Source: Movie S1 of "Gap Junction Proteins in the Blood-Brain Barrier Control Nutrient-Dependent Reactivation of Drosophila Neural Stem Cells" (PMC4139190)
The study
Quiescent neural stem cells in the Drosophila larval central nervous system re-enter the cell cycle after the larva feeds. The authors test what gap junction proteins (innexins), calcium and insulin-like peptides in the blood-brain barrier (BBB) glia, which envelop the brain, have to do with this.

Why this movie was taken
It is the fed control for the calcium imaging; other movies show an innexin mutant, a newly hatched larva and a starved larva. A living, intact, fed control larva, about 7 h after hatching and before stem cell reactivation, was immobilised in oil under a coverslip. moody-GAL4 drives both markers in the BBB glia: the calcium sensor GCaMP3 (green, brighter when calcium rises) and mCD8-RFP (red, cell membrane). Single panel, one confocal focal plane, 40x objective, anterior to the left. The larva can move, which shifts the focal plane; red serves as the reference for this. About 15 min in total; 1 s of movie is 70 s of real time (about 6 s per frame, calculated). No clock or scale bar is given.

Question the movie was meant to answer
Does calcium in the BBB glia change over time in a fed larva, and how does the signal in different parts of the layer compare?

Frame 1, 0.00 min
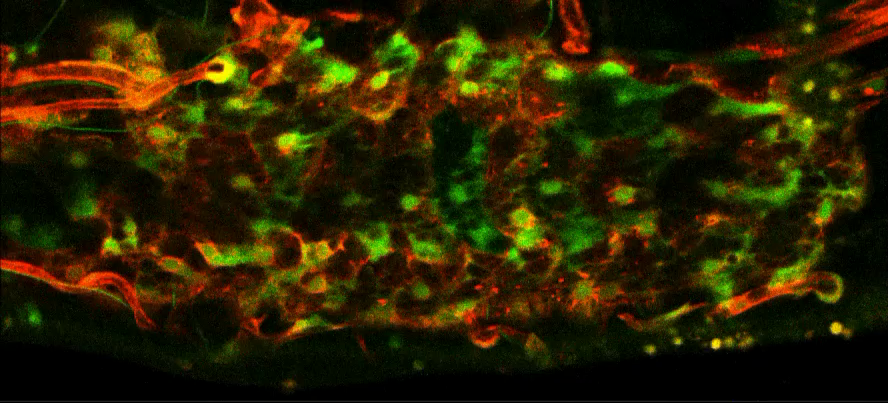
The blood-brain barrier glia of this living larva, probably mostly subperineurial cells given the moody-GAL4 driver, form a thin sheath of large, flat cells around the central nervous system. Septate junctions between such cells seal the brain from the haemolymph, while gap junctions built of innexins can link neighbouring cytoplasms. From other work, feeding lets the fat body sense amino acids and send a signal to the brain, where glia release insulin-like peptides that wake the quiescent stem cells beneath them. At about 7 h after hatching those stem cells, unlabelled here, have not yet reactivated. The experiment asks whether glial calcium, which could drive peptide secretion, changes over time and whether different parts of the layer change together.

At this moment the layer looks uneven: GCaMP3 is bright in scattered rounded and irregular patches, probably cell bodies and thicker cytoplasm, and dim between them, including a weakly lit area mid-tissue. mCD8-RFP traces glial membranes and strong cords at the margins, probably ensheathed nerves. One optical plane cuts a curved sheet at varying depths, so this patchiness need not mean that calcium differs between cells; a single frame gives no baseline, and synchrony remains untested.

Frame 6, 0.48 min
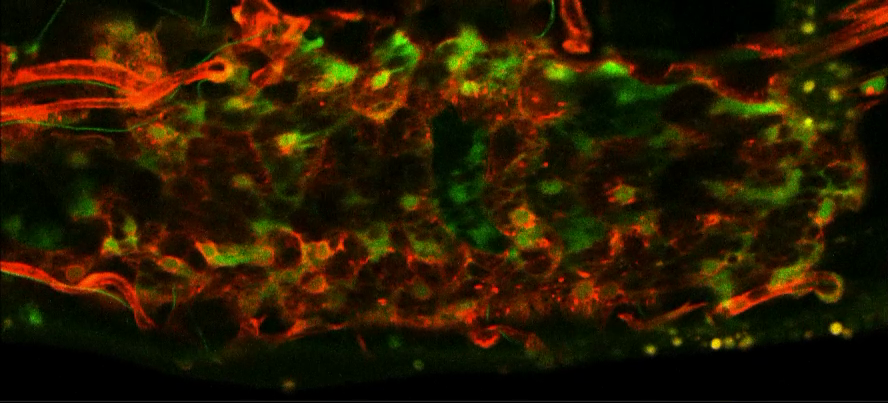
The barrier glia are probably in the falling phase of a calcium rise that began before recording. GCaMP3 fades progressively over about half a minute along both flanks and toward the posterior tip, and also in the weakly lit mid-tissue area. mCD8-RFP keeps its outlines and much of its strength, so the glia have not simply slid out of focus.

The decline is widespread but graded across the layer. Cells along one flank and the ensheathed nerve end near the anterior lose more than half of their excess signal, cells in the middle lose somewhat less, and those on the opposite flank still keep about three quarters of theirs. A brighter or thicker cell would still lose the same fraction at the same time, so the difference is one of timing: release probably stops, or clearance begins, earlier on one side. Pumps returning calcium to the endoplasmic reticulum or out of the cell could produce such a decay, and gap junctions could pass the change between neighbours. Photobleaching of GCaMP3 remains possible; a later recovery would argue against it. The first frame therefore should not be treated as a resting baseline, and one shared decline does not yet establish synchrony.

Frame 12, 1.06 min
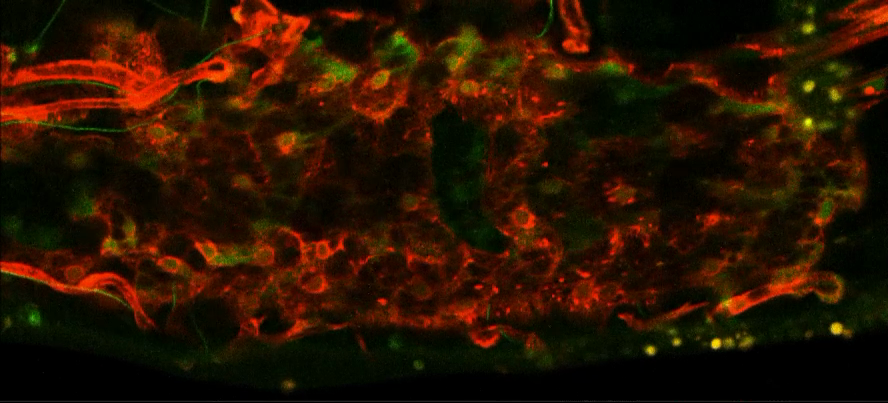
The barrier glia continue to lose calcium, and the decline now passes across the layer to the flank that had stayed bright. GCaMP3 falls to half of its starting excess at about 23 seconds along the first flank, about 35 seconds through the middle and about 47 seconds along the opposite flank. By 1.06 min the first flank is almost down, while the late one still keeps about a fifth of its excess. Shut-off of the transient is therefore ordered in space rather than simultaneous, either because it spreads from side to side or because the late flank had begun its rise later, before recording.

mCD8-RFP outlines stay in place and strong, and the fine, probably tracheal, threads keep their signal, so a focus shift or general loss of detection is unlikely. GCaMP3 responds to falling calcium within about a second [PMC4630588], so a fall lasting about a minute would reflect slow cellular clearance, with pumps perhaps working against continuing release or entry. Calcium or IP3 passing through gap junctions could link neighbours in such a graded order, but a shared input arriving unevenly could too. Bleaching is still not excluded; only a renewed rise would settle that.

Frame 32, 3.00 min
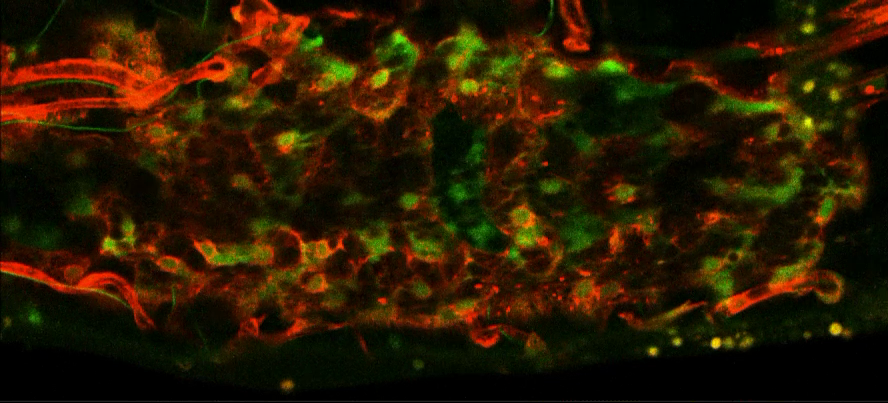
The barrier glia rest at low calcium for about a minute and a half, then fire a new calcium rise almost together. GCaMP3 stays dim until 2.71 min, then within about 17 seconds brightens along both flanks, in the mid-tissue area and at the posterior tip, while mCD8-RFP outlines and the nerve cords hold position and strength. This recovery rules out bleaching as the main cause of the earlier fade and supports a falling calcium transient.

The rise is much faster than the decline, as expected if channels open abruptly and pumps clear slowly. Release from the endoplasmic reticulum through IP3 receptors, amplified by calcium itself, is a likely source. A small cell cluster on one anterior flank brightens slightly by 2.32 min, before the rest, but whether it triggers the others is unclear. Gap junctions could recruit neighbours this quickly; a shared input could too. The anterior part responds less, so the response is coordinated but not uniform.

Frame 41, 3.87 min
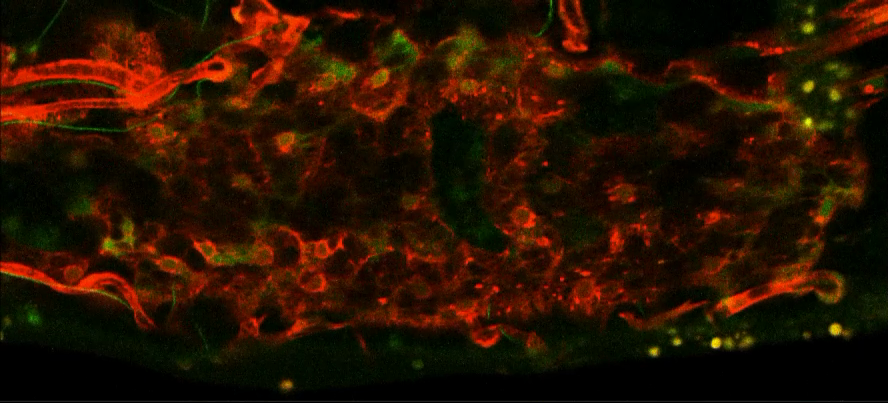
The barrier glia now end their second calcium transient, and again most of the layer does so nearly together. GCaMP3 holds near its peak until about 3.10 min, then fades steadily to 3.87 min along both flanks, in the mid-tissue area and at the posterior tip. In several rounded cells the GCaMP3-filled interior dims while the mCD8-RFP rim stays sharp, so calcium is falling inside cells that remain in focus.

The slow decay after a fast rise resembles the first decline, and the same flank again fades last, though now by only about 8 seconds instead of 24. That repeat suggests a lasting difference between the two sides, such as slower clearance or longer release. One place keeps its own time: the hooked end of a cord at the posterior edge, probably glia around a nerve, hardly joined the pulse and brightens slightly at about 3.77 min while the sheet falls. Store release has probably shut off, perhaps through calcium inhibiting IP3 receptors, leaving pumps to refill the stores. A fed larva can therefore produce recurrent pulses, with brightest phases roughly three minutes apart, but two transients do not establish a regular rhythm. Neither the trigger nor the role of gap junctions can be read from this fall.

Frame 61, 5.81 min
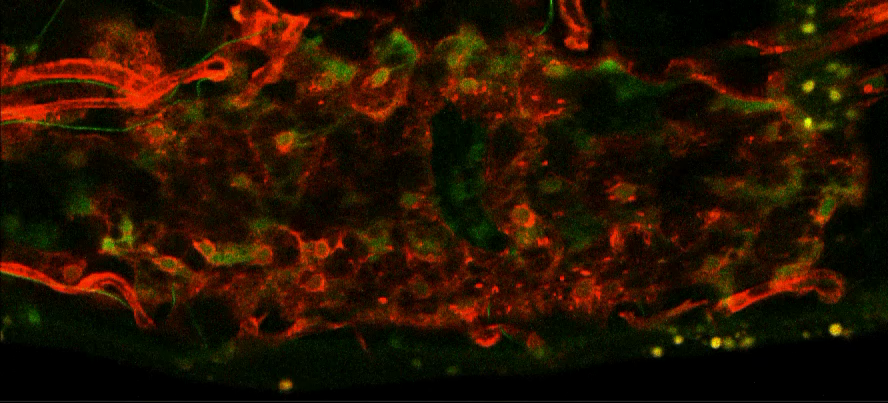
The barrier glia stay at low calcium for about a minute, then begin a third coordinated rise that is much weaker than the second. GCaMP3 settles to its lowest by about 4.5 min, shows no clear lift across the layer at 5.13 min, and is clearly brighter by 5.52 min along both flanks, in the mid-tissue area and at the posterior tip. It peaks near 5.71 min at only about a quarter of the previous gain. mCD8-RFP outlines hold position without a matching gain, so calcium rather than focus is changing.

The return after nearly three minutes strengthens the case for repeated pulsing, perhaps with refilling of endoplasmic reticulum stores setting the pause. A smaller and more gradual rise, over roughly half a minute, would fit stores only partly refilled or a weaker drive. The middle and posterior part of the late-fading flank, the mid-tissue area and the posterior tip gain most, and the anterior changes least. A few anterior patches on the opposite flank behave differently: they climb slowly from about 4.2 to 4.8 min, ahead of the shared rise, so local calcium can build without immediately starting a pulse. No front is visible at this frame rate, so gap-junction coupling and a shared input both remain possible.

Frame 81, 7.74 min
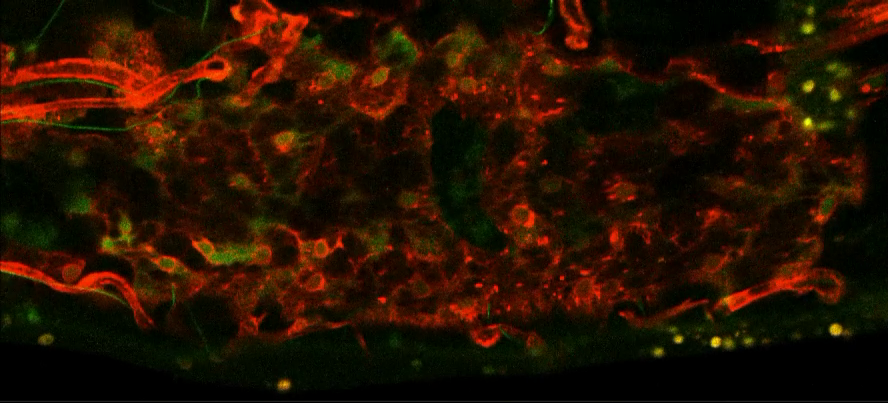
The barrier glia end their third calcium transient together and return to low calcium. GCaMP3 is already fading by 6.10 min and is low by about 6.48 min in the mid-tissue area, at the posterior tip and along the late-fading flank, including the bright patches in its anterior half. mCD8-RFP outlines stay in place, so calcium has fallen inside cells that are still in focus. No clear fourth pulse appears by 7.74 min. Pumps have probably caught up with release, and this pause may let stores refill or IP3 receptors recover.

A few anterior patches on the opposite flank do not follow. The largest of them keeps the level it reached around the third pulse and then climbs further from about 7.1 min, while the rest of the layer lifts by only a few percent. Calcium there appears to be held up locally, perhaps by continued entry or release that neighbouring cells do not share. Pulses have so far peaked roughly three minutes apart, but whether gap junctions or a shared input aligns the cells remains open.

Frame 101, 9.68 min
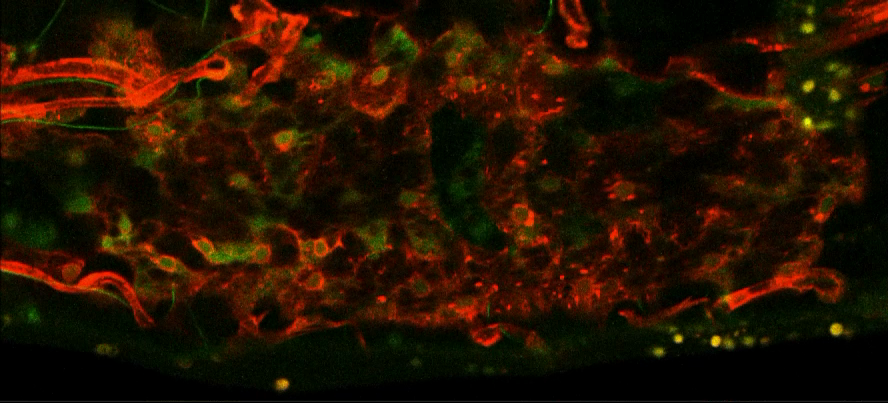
The barrier glia produce no shared pulse, while one spot at the posterior edge fires alone. GCaMP3 at the hooked end of a cord, probably glia wrapping a peripheral nerve, starts to rise at about 8.0 min, reaches about three times its resting level by 8.32 min and is back near rest by 9.00 min. Its mCD8-RFP outline stays put, so this is a brief local calcium rise rather than movement. Glia at this spot can evidently raise calcium without recruiting the sheet; weak coupling there, or a rise too small to spread, could explain that.

Elsewhere calcium begins to creep upward instead of pulsing. GCaMP3 climbs steadily by about 5% over the layer and by 10 to 15% in the mid-tissue area and the flank beside it, while the posterior tip stays level and mCD8-RFP slowly weakens. This is slow compared with any pulse, but it runs in one direction well beyond frame-to-frame variation. The earlier spacing of roughly three minutes does not hold, since nearly four minutes have passed since the third peak. The glia seem to be moving from pulses to a slowly rising resting level, as a small sustained leak or entry, or weaker pumping, could produce.

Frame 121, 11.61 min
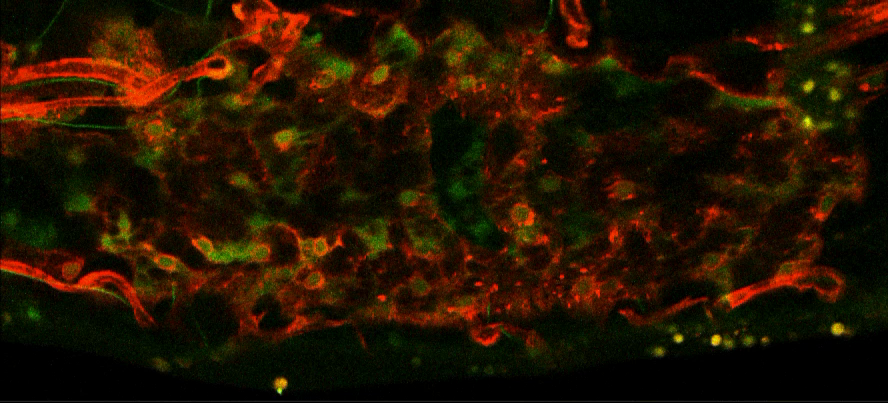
Calcium in the barrier glia keeps rising slowly, with no shared pulse for nearly six minutes. Between 9.68 and 11.61 min GCaMP3 climbs by about 7% over the layer and by 10 to 15% along the middle of both flanks and in the mid-tissue area, and it strengthens at the anterior nerve end too. The posterior tip, level until now, starts to follow after about 10.6 min. The total climb since the third pulse ended now exceeds the height of that pulse.

The climb is probably calcium rather than focus. It appears mainly in the cells that pulsed earlier, mCD8-RFP weakens slightly instead of gaining, and bright droplets in neighbouring tissue do not brighten, so detection has not improved. A small shift in depth could still add to it locally. Sustained low-level release or store-operated entry could hold calcium up without pulses, and lasting calcium can itself inhibit IP3 receptors. Immobilisation in oil, with little oxygen, could also starve the pumps of ATP and let calcium creep upward. Loss of pulses here therefore does not mean that the glia are at rest, and it says nothing against gap-junction coupling.

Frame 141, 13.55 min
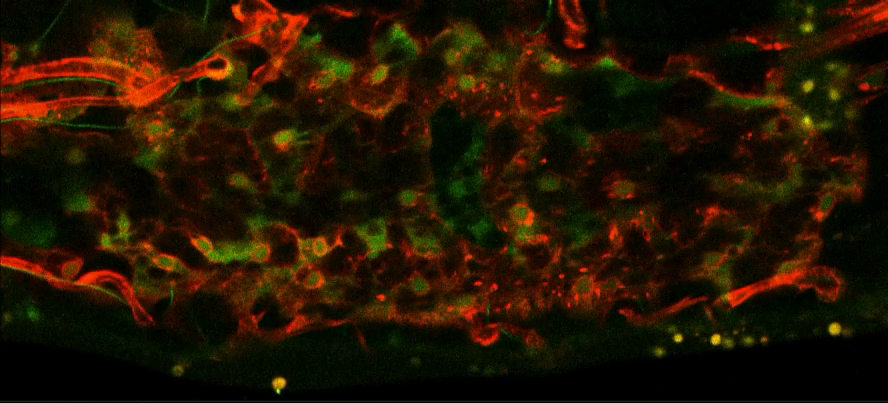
The slow calcium climb in the barrier glia continues but is losing speed, and still no shared pulse interrupts it nearly eight minutes after the third peak. GCaMP3 rises by about 5% over the layer between 11.61 and 13.55 min. The gain is now clearest at the posterior tip, on the posterior half of both flanks and at the anterior nerve end, about a tenth in each, while the anterior flank patches change less. No local flash like the earlier one at the posterior nerve end appears.

mCD8-RFP outlines shift subtly and their signal falls a little further, so a small change in depth may contribute in places. It would not easily raise GCaMP3 in so many of the earlier pulsing cells while the membrane marker weakens. The slowing would fit calcium approaching a new balance, where pumps again match entry and release. The absence of pulses has now lasted more than twice the earlier interval between peaks, so a brief delay in store refilling is a less likely explanation. A change from pulsing to sustained release, or reduced pumping under the stress of immobilisation, fits better, but neither is measured here.

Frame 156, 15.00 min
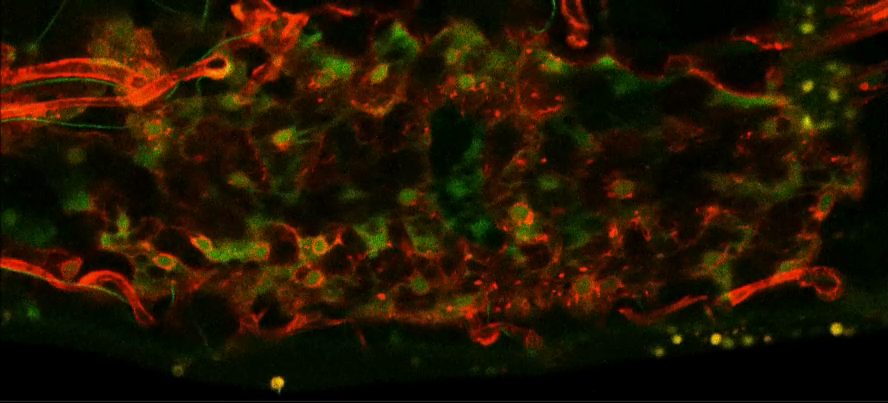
The barrier glia finish the recording at a raised calcium plateau, about nine minutes after their third shared peak. GCaMP3 is almost level over the layer, with small further gains at the posterior tip, along the posterior flank and in the mid-tissue area, and none in the anterior flank patches. It stands about a quarter above the quiet level that followed the third pulse, close to half the height of the second pulse. mCD8-RFP is weaker than at the start and its outlines have shifted only slightly, so neither better detection nor focus alone accounts for this level.

Calcium in this fed larva's barrier therefore changes over time in two ways. Three transients fell, and the later two rose, nearly together over much of the layer, weakest at the anterior end. A slow rise over many of the same cells followed, with one local flash at a posterior nerve end. Pumps balancing a sustained leak or entry would give such a plateau; whether that is a response to feeding or a sign of stress from mounting cannot be told here. The shared timing fits gap-junction coupling, but only the comparison with the innexin mutant can test it, and only starved larvae can test dependence on feeding.

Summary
The blood-brain barrier glia form a sealed sheet around the larval nervous system, and gap junctions can link their cytoplasms. In this fed larva, GCaMP3 reports a calcium rise already high at 0.00 min that decays over about a minute, first on one flank and about 24 seconds later on the other. After a quiet pause, much of the layer rises again within about 17 seconds from 2.71 min and fades from about 3.10 to 3.87 min. A third rise is clear by 5.52 min, peaks near 5.71 min and is over by about 6.48 min. It is slower and reaches only about a quarter of the second one's gain.

After that, one posterior nerve end flashes alone, peaking at 8.32 min. No coordinated pulse follows, but calcium does not rest: from about 7 min GCaMP3 climbs slowly in most of the cells that had pulsed and levels off after 13.5 min about a quarter above its quiet level, while mCD8-RFP weakens. Store release, probably through IP3 receptors, followed by pump clearance would explain the pulses; sustained entry or weaker pumping would explain the climb.

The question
Yes for change over time. GCaMP3 falls from 0.00 min, rises again from 2.71 to 3.00 min, fades by 3.87 min, rises weakly by 5.52 min and then climbs slowly to the end, without a matching gain in mCD8-RFP. Both flanks, the mid-tissue area and the posterior tip change nearly together: their half-rise times in the second pulse agree within about 2 seconds. The falls are ordered from one flank to the other, the anterior end responds less, and nerve ends can behave separately.

The movie does not establish sustained oscillation. The first rise was not seen, the third is small, and no shared pulse follows. Frames about 6 s apart in one plane could miss a fast wave. Coordination fits gap-junction coupling but also a shared input, and this control alone tests neither coupling nor feeding. In the innexin-mutant movie, parts of the layer show almost no shared change (median correlation near 0, against about 0.8 here), which favours coupling, though that is one larva of each kind.

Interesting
First, pulses weaken from 0.00 to 3.10 to 5.71 min and give way to a slow rise. The glia may have moved from pulsed to sustained release, or low oxygen under oil may be weakening their pumps. I am confident of both trends and unsure of the cause. Loss of pulses is not inevitable under such imaging, since the newly hatched larva pulses many times in its movie. A store-calcium sensor, and mounting with better oxygen supply, would help.

Second, glia at nerve ends may be separate from the sheet. The anterior nerve end is bright at 0.00 min but rises only weakly with the second pulse; the posterior one hardly joins that pulse, brightens slightly as it fades, and fires alone at 8.32 min. These could be weakly coupled or different glia. I am moderately sure; dye transfer or local calcium uncaging would test it.

Third, the transients end later on one flank than on the other, by about 24 seconds in the first fall and 8 seconds in the second. Shut-off may spread through coupled cells, or the two sides may differ in clearance. I am fairly sure of the order, less of its meaning. Faster volumetric imaging with a ratiometric sensor, across several larvae, would test it.

